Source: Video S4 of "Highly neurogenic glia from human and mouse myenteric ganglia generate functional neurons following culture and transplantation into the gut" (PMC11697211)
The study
The authors isolate fragments of myenteric ganglia from the muscle layer of mouse and surgically resected human intestine, culture the cells as neurospheres and monolayers, and test their properties in culture and after transplantation into mouse gut.

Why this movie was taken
It is part of the functional testing of the human cells. Monolayer cultures (passage 2) derived from human myenteric ganglia were loaded with Fluo-4, a cell-permeable dye that brightens when intracellular calcium rises; it is not specific to neurons. Signal is shown in false colour on black; the colour scale is not given. Left panel, "Control": acetylcholine (ACh) alone. Right panel, "TTX": a culture preincubated for 10 min with 1 µM tetrodotoxin, a voltage-gated sodium channel blocker, before ACh. ACh was spritzed to a final 100 µM; an "ACh" label is present at lower left of each panel in the last frame. The printed clock, with a growing bar, runs from 0 to 90 s. Widefield microscope; no spatial scale is given.

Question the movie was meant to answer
How does calcium signal in these cells behave before and after ACh, and does it differ between the two panels?

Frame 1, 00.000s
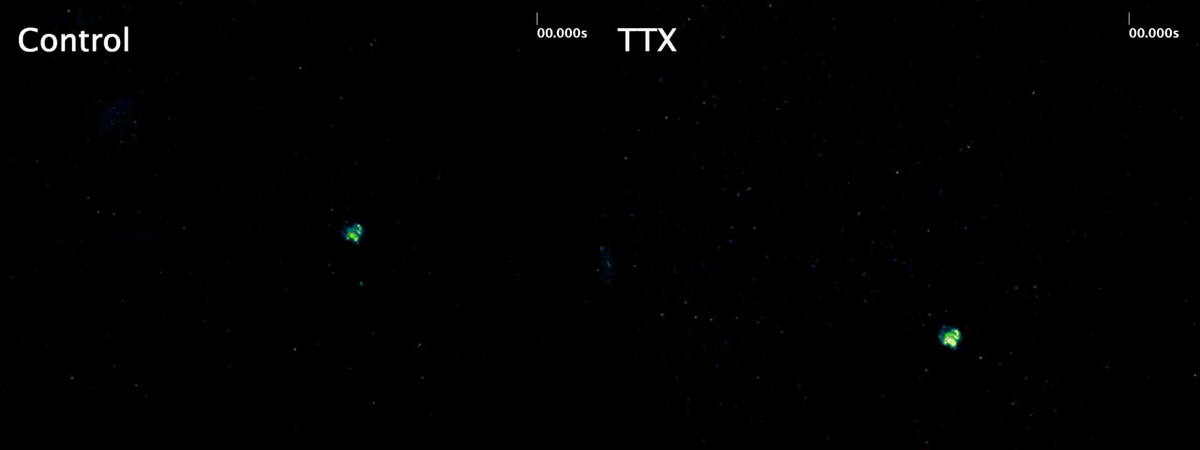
These cultures descend from human myenteric ganglia, the clusters of neurons and enteric glia that control gut motility; at passage 2 they may also hold progenitors and contaminating muscle-layer cells, and Fluo-4 does not distinguish between them. In enteric neurons, ACh opens nicotinic receptors, and the resulting cation entry depolarises the membrane. Voltage-gated sodium channels can turn that into spikes, which open calcium channels. Muscarinic M1/M3-type receptors can instead release stored calcium through Gq and IP3, in neurons and non-neuronal cells alike. TTX therefore tests how much of a response needs sodium spikes. A surviving response would not rule out neurons, since nicotinic receptors pass some calcium directly and some enteric sodium channels resist TTX.

At 0 s, with no ACh label showing, most cells are probably at rest, pumping calcium out or into stores, so both fields are almost dark apart from a bright clump and scattered faint points. The clump has the same shape in both panels and the points around it have the same spacing, only displaced, so the two panels most likely show the same cells recorded twice. That makes each cell its own comparison, but the order of the two recordings is not stated, and the clump and points are brighter with TTX, through display scaling or raised resting calcium. The faint patches do not match between panels and may be out-of-focus material. The clump could hold raised calcium, or thick or dying cells that take up more dye; only change from this baseline will be informative.

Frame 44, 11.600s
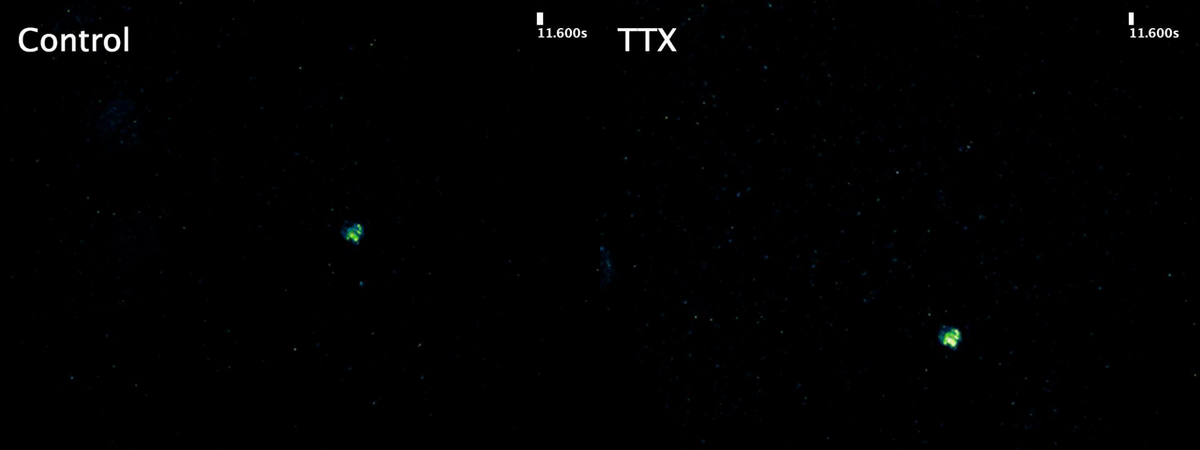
The cells of the control recording stay at rest through the first 11.6 s: none shows a clear calcium rise, and the clump and faint patches hold their level. The TTX recording is not silent. At least three well-separated cells brighten one after another, near 7, 9 and 11 s, each for about 4–5 s, without moving and without their neighbours following, while one already raised at 0 s fades by about 3 s. A rise and fall of a few seconds in a fixed, cell-sized point is what a single-cell calcium transient looks like, so these are probably spontaneous events that do not need TTX-sensitive sodium spikes.

Such events are known elsewhere: in mouse colon, TTX lowered the rate of spontaneous transients in cholinergic myenteric neurons by 61% and left their size unchanged (PMC8365335), and early fetal mouse enteric cells have TTX-resistant calcium activity (PMC11363105). Non-neuronal store release would also fit. That they appear only in the TTX recording is not what a spike blocker alone should do, so recording order, an earlier exposure to ACh or higher display gain may contribute. The steady clump argues against large oscillations within it.

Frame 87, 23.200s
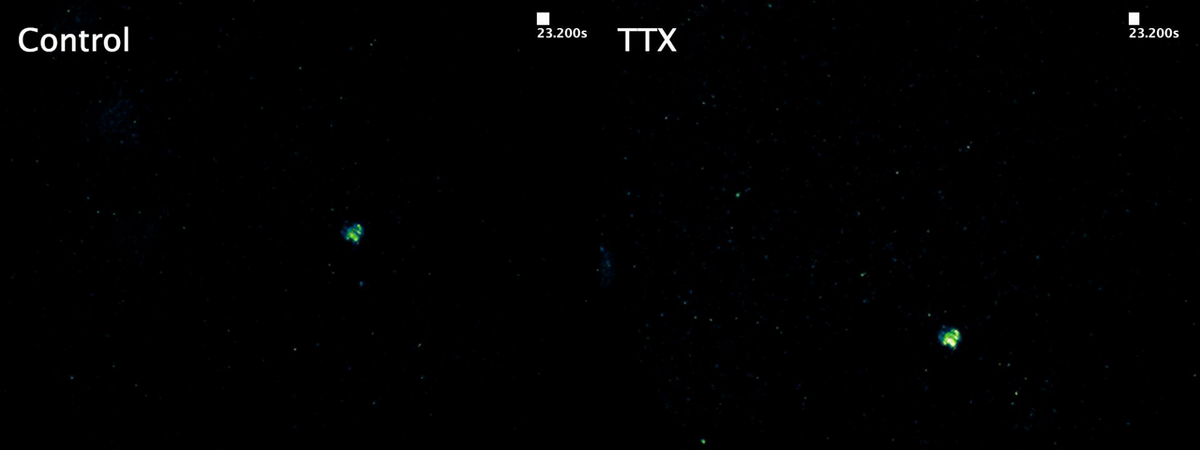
The TTX recording becomes more active: about a dozen cells show single calcium transients between 11.6 and 23.2 s, still with no ACh label. The clearest, left of the field's centre, rises at about 18.3 s, stays high for about 5 s and is fading by 23.2 s; others start between about 20 and 23 s, well apart from one another. Each keeps its position and rises from a point already faintly visible, so these are probably calcium transients in fixed single cells and not detector noise, drifting debris or trapped dye. Since no neighbour follows, they look intrinsic to each cell and not a spreading wave. Store release, calcium channels that open without sodium spikes, or TTX-resistant sodium channels could drive them; the movie cannot separate these.

The same field in the control recording shows no comparable transient over this period, and the clump and faint patches stay level. The cells are therefore able to rest quietly, and something in the TTX run, whether drug, time in the bath, recording order or display gain, makes isolated activity visible. With no label yet, none of it is a response to ACh.

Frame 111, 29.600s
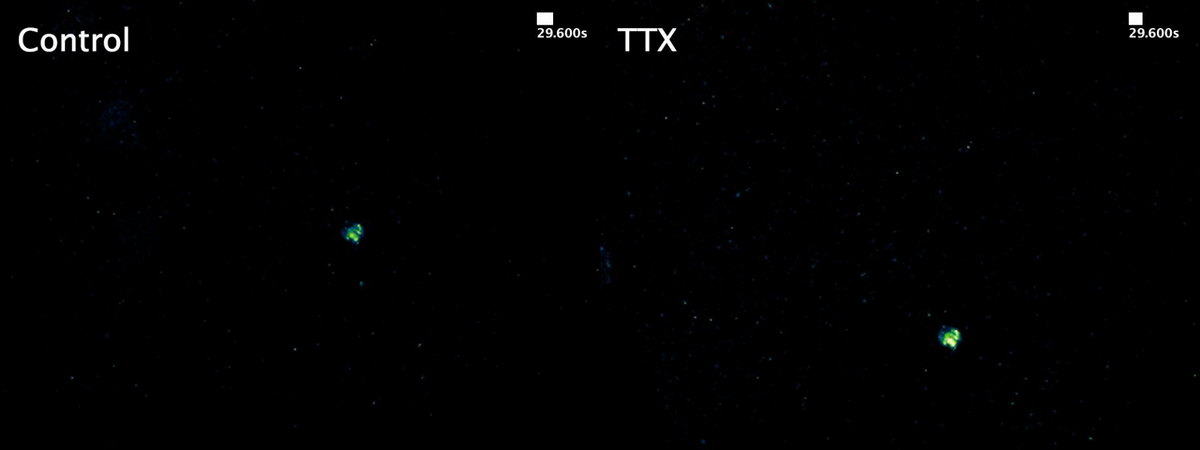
The transients that began by 23.2 s in the TTX recording end one by one, most within about 3–8 s of starting, so these cells can clear calcium promptly with TTX present. Two further cells rise near 27.5 s, far from each other. None recruits a neighbour and no wave crosses the field. Events of this duration in fixed points are better explained by calcium transients in single cells than by dye deposits flickering at the detection limit, although many of the fainter, constant points could still be such deposits or simply resting cells.

The control recording stays at resting calcium through 29.6 s, with its clump, points and faint patches all level. It therefore has nearly 30 s of quiet baseline against which an ACh response can be judged. The TTX recording has a different baseline, of about 18 single-cell transients in 30 s, and any ACh response there must stand out from these. The ACh label is still absent.

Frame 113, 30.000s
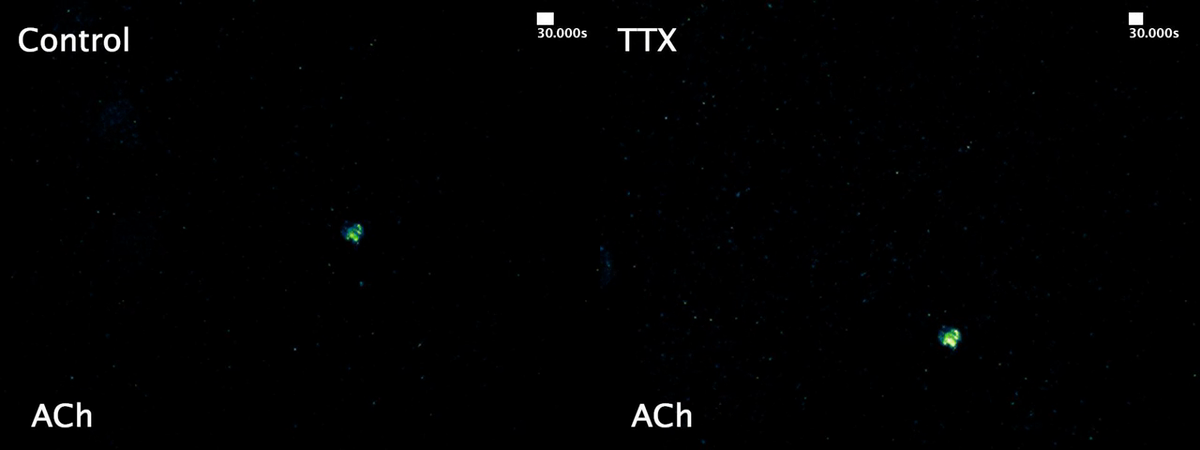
The control cells are still at resting calcium as the ACh label appears at 30.0 s, presumably marking the start of the spritz. In the TTX recording one cell that rose at about 27.5 s is still bright, but it did so before the label; otherwise the cells, the clump and the faint patches look as they did 0.4 s earlier. There is no response yet with or without TTX.

This silence does not count against functional receptors. ACh must first reach the cells and mix towards 100 µM, and the label may not mark its arrival. Once it does arrive, nicotinic channels open within milliseconds, although the calcium rise needs longer to build. Muscarinic release through Gq and IP3 usually lags by a second or more. Delivery time could therefore blur the two routes, making latency alone a weak guide to the receptor. In the control, the quiet 30 s baseline means that a clear rise from here would be hard to attribute to spontaneous activity, though the flow of the spritz could itself stimulate cells. With TTX, only a cluster of rises in time, or a rise shared by many cells, would separate an ACh response from the spontaneous transients.

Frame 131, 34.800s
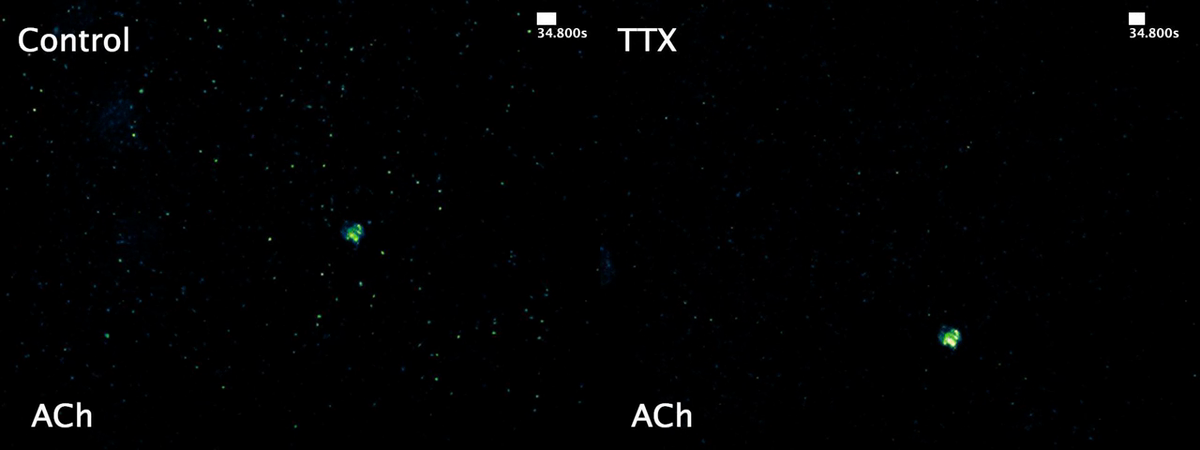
The control cells are now responding to ACh: scattered points begin to brighten between about 33 and 34 s, and by 34.8 s they are lit across most of the culture. Those lit at 34.0 s stay in place and remain bright, so this is a calcium rise in fixed cells; many points are probably single cell bodies at low magnification, and the clump a cell cluster. The clump joins in, its signal up by about a fifth at 34.8 s, so it holds at least some living, responsive cells. The faint patches brighten too, probably by collecting light from responding cells out of focus.

A typical cell climbs within about 0.8 s, yet recruitment is staggered and shows no clear front, as expected if ACh reaches cells of differing sensitivity rather than a wave passing between neighbours. The 3–4 s lag probably includes mixing, so nicotinic and muscarinic routes both remain possible.

The TTX recording, which shows the same cells, has no such wave of responses so far: one cell rises near 31.6 s and another near 34.3 s, no more than its spontaneous rate would give. Sodium spikes may be needed, but later ACh arrival there could look the same.

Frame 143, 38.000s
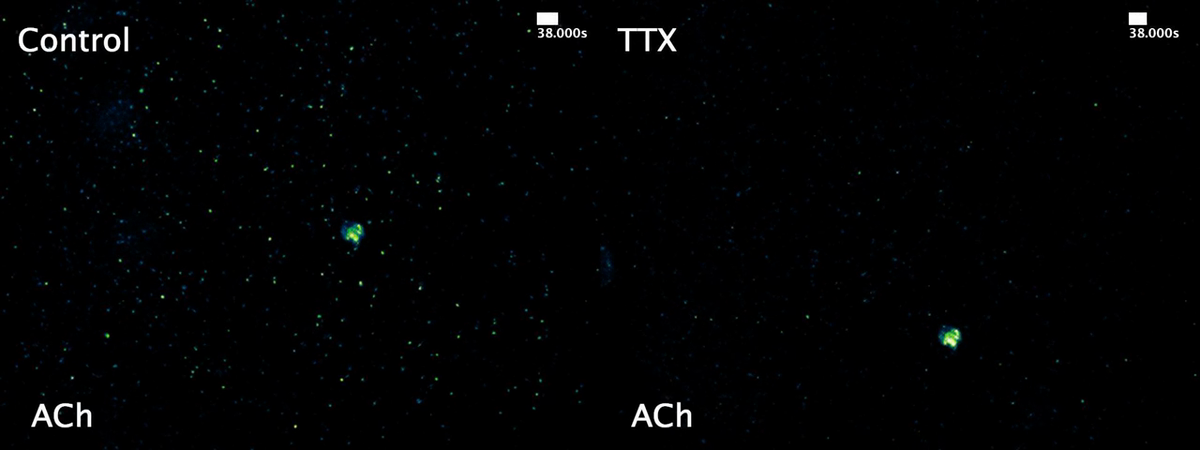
The control cells move from recruitment towards a held calcium rise. About 70% of those that will respond in the first wave are up by 36 s and recruitment then slows, with most staying bright in fixed positions to 38 s. New responders appear among earlier ones rather than along an edge, which still favours ACh acting on each cell separately; a slight tendency for one side of the field to lead probably reflects delivery. The clump keeps climbing, to about 60% above its resting signal, more slowly than single cells.

Cells lit at 34.8 s remain bright more than 3 s later, longer than I would expect from one brief spike. Repeated firing, continuing calcium entry or muscarinic store release could each sustain the signal.

With TTX, a small response now appears. About nine scattered cells rise between 35.3 and 38 s, roughly twice the earlier spontaneous rate or more, and many resting points brighten slightly at about 35.5 s, as does the clump from about 37 s. ACh has therefore probably arrived, about 2 s later than in the control, although a small focus shift from the spritz could brighten the points. The same cells that answered strongly without TTX mostly stay dark, so density or dye loading hardly explains the difference. Sodium spikes probably support much of the control response.

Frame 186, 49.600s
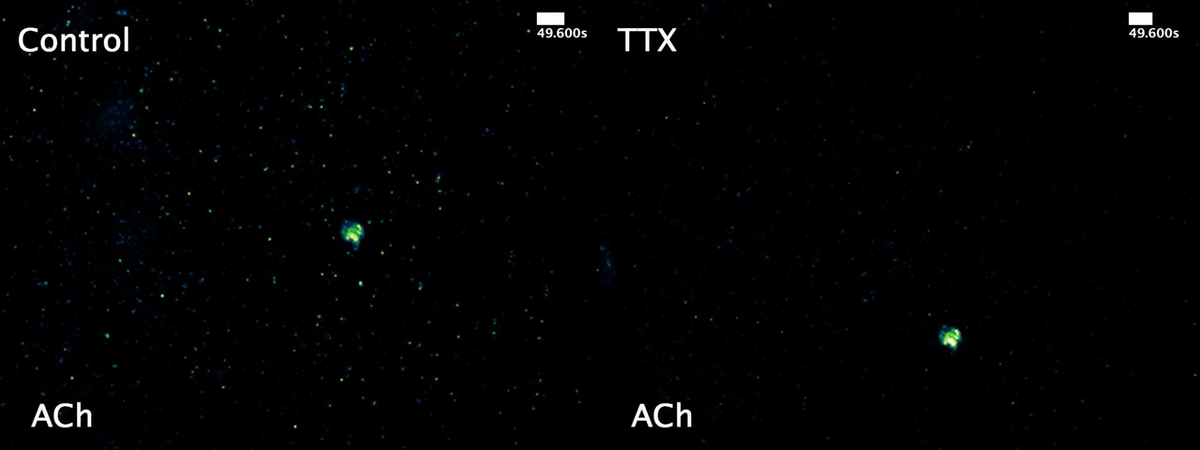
The control cells hold their calcium rise for a further 11.6 s, with only slow, partial recovery: almost nine in ten of the early responders are still above half their initial peak at 49.6 s. Recruitment has slowed but not stopped. Roughly thirty more cells rise for the first time, one of them especially bright, between about 45.6 and 47.6 s, away from the clump. The clump itself climbs to nearly twice its resting signal and levels off, a slower course than in the single cells.

Nicotinic receptors alone could sustain part of such a plateau. Alpha7 receptors desensitise within seconds, but human α3β4 receptors, the ganglionic type also found in mouse myenteric neurons (PMC8365335), kept building depolarisation for about 40 s in saturating ACh (PMC3828267). Repeated firing, continued calcium entry or muscarinic signalling could add to it.

With TTX, a few more cells rise between 38 and 42 s, then each falls back, most within about 3–9 s, and by about 48 s the single-cell activity has stopped. Only the clump keeps brightening slowly, by about 12% since 30 s. Some ACh-driven calcium signalling therefore probably survives TTX, but it is rare and brief. The widespread, long plateau is what fails without TTX-sensitive sodium spikes, unless an earlier ACh exposure had already desensitised these cells.

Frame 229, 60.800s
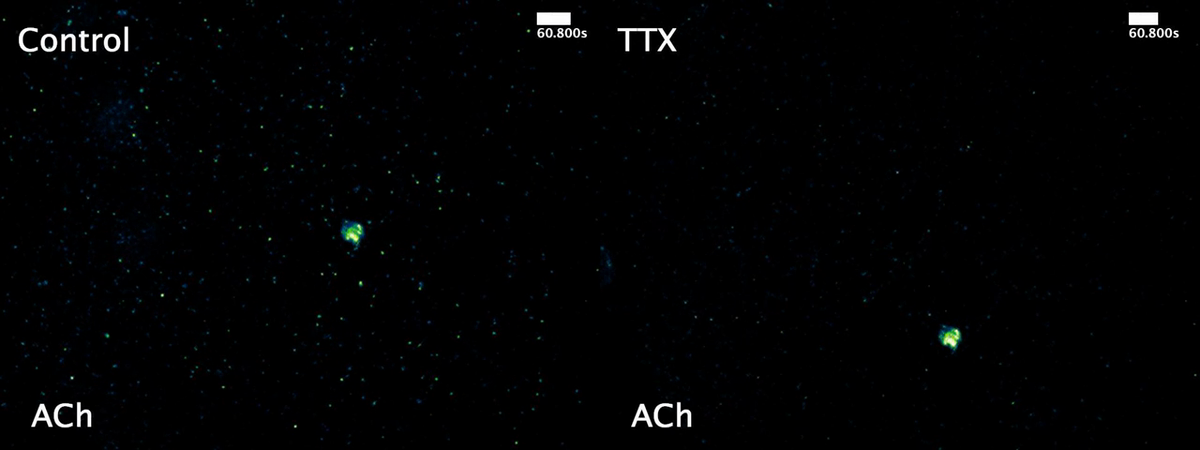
Most control cells still hold raised calcium 31 s after the ACh label: about four in five of the early responders remain above half their initial peak, and no new wave of recruitment crosses the field. Single cells are now leaving the plateau in different ways. The bright late responder is high until about 51 s, has clearly dimmed by 53 s and is almost back to rest by 60.8 s. About fifteen others dip and then rise again, each for a few seconds, and a few cells respond for the first time. Neighbours do not follow, so recovery and renewed activity both seem to be set cell by cell.

Because cells can lower their calcium within seconds and raise it again, slow clearance or slow dye unbinding is a weaker explanation for the plateau. The cells probably still have calcium entering or being released, perhaps through repeated firing too close together to resolve. The slight overall dimming may reflect receptor desensitisation, ACh dilution or breakdown, or dye bleaching. The clump stays at nearly twice its resting signal.

The TTX recording has no clear single-cell transient over this period, fewer than before ACh, while its clump creeps up slightly. A large response merely delayed by TTX now looks unlikely.

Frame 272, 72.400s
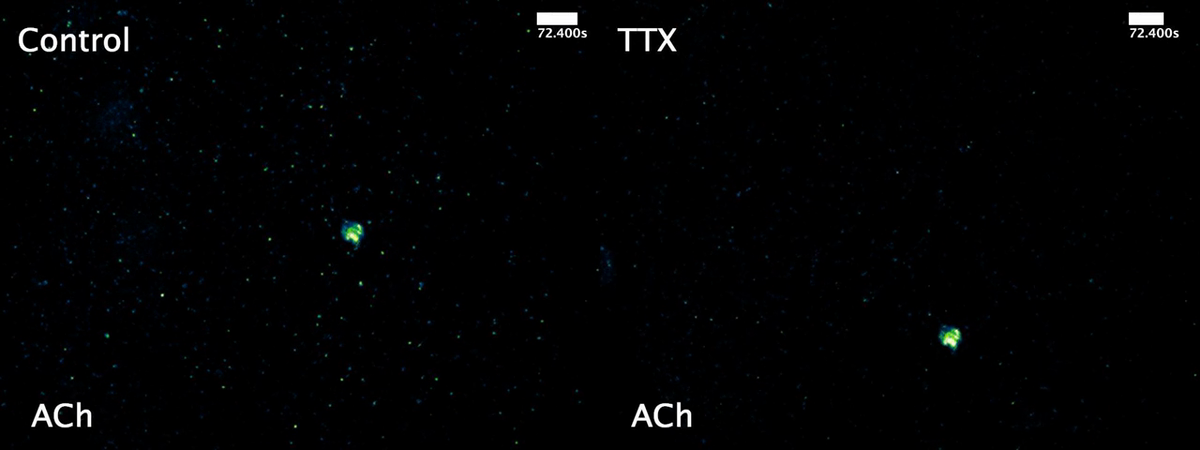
The control cells are slowly recovering, and they do so one at a time. Just under 60% of the early responders are still above half their initial peak at 72.4 s. Several cells drop close to baseline at different moments, around 65, 69 and 71 s, while neighbours that were equally bright stay lit. Recovery is not one-way: about thirty renewed rises occur in this period, in cells that had already dimmed. One near the faint patches, almost back to rest by 62 s, rises again at about 66 s, peaks near 67 s and is low again by about 72 s.

Bleaching or ACh dilution alone should dim cells evenly and could not restart them, so calcium entry or release is probably switching off and on within each cell. Repetitive firing that breaks up into bursts would do this; so would calcium oscillations from stores. The clump holds its raised level, which also argues against strong bleaching, unless its display is saturated.

The TTX recording shows no comparable renewed bursts more than 40 s after the label, only two faint points that begin to rise slowly from about 67 s. Since TTX spares store release and intrinsic calcium channels, this fits bursts that depend on sodium spikes, though there is no later stimulus to show that the cells could still respond.

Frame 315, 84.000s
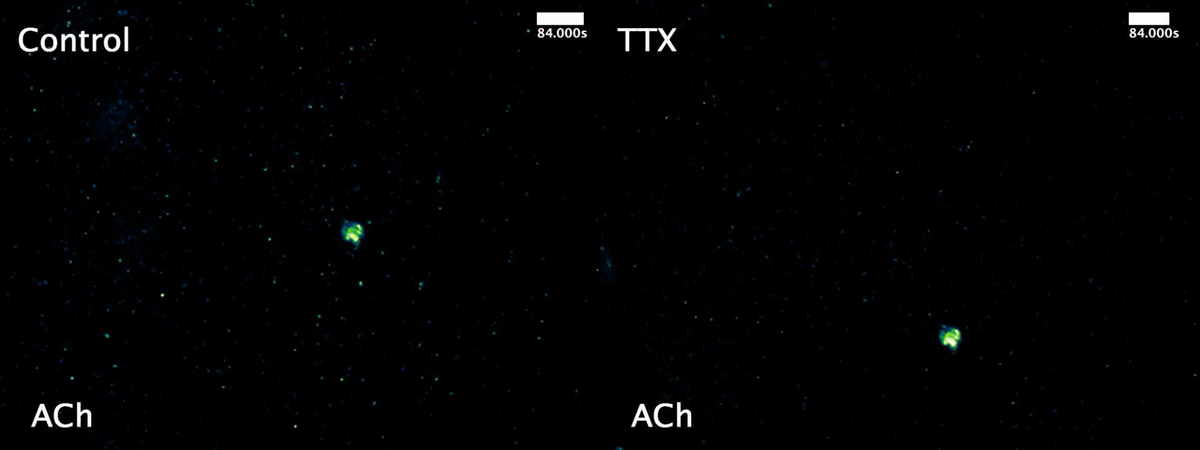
The control cells keep recovering towards rest, and the culture is breaking up into brief rises in single cells. About forty renewed rises occur between 72.4 and 84 s, many lasting only a few seconds. Between the faint patches and the clump, one cell is up at about 75 s and has faded by 78 s; nearby, another rises by 76 s and falls by about 80 s, and a third rises at about 79 s. All three had answered ACh earlier and then dimmed, as had a cell that is bright again at 74 s and near baseline by 80 s. These are therefore repeat responses in cells already known to be ACh-sensitive rather than new recruits.

They probably reflect short bursts of firing or store release, driven by residual ACh, intrinsic activity or perhaps synaptic input. Cells firing close together in place and time are too few to show communication between them. Beneath these bursts the sustained component is falling: only about a third of the early responders remain above half their initial peak at 84 s.

With TTX there are no such bursts; two faint points rise slowly and stay up. This fits spike dependence of the bursts without proving it.

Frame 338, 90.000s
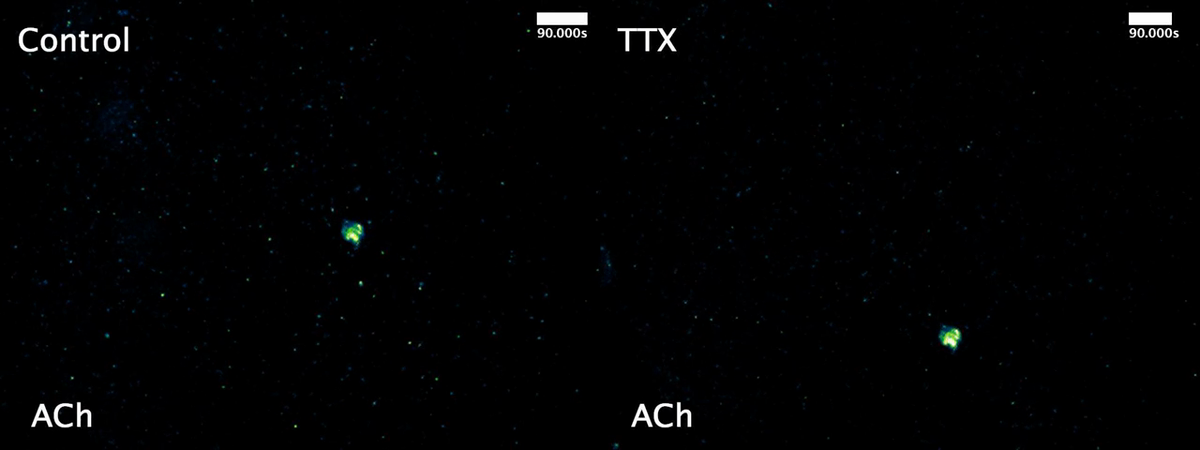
The control cells end the recording still recovering one by one, with calcium well raised in about a quarter of the early responders a full minute after the ACh label. One cell that had stayed bright throughout dims from about 84 s and is almost at rest by 90 s, while renewed rises continue: about twenty begin after 84 s, some near 86 and 87 s in cells that had answered earlier. Their neighbours do not join in, so residual ACh or intrinsic firing in single cells remains more likely than a spreading signal. Continued rises this late also show that falling calcium does not mean the whole culture is exhausted. The clump still holds nearly twice its resting signal.

The TTX recording stays close to baseline, apart from one cell at the edge of the field that rises at about 85 s and fades, and the clump, which ends about a fifth above its level before ACh. Because both panels show the same cells, most of which answered ACh only without TTX, differences in density or dye loading explain little of the contrast. It supports a neuron-like response that depends largely on sodium spikes, with a small TTX-resistant part. Yet Fluo-4 cannot identify the responders, and if the TTX run came second, desensitisation by the first ACh exposure would look similar.

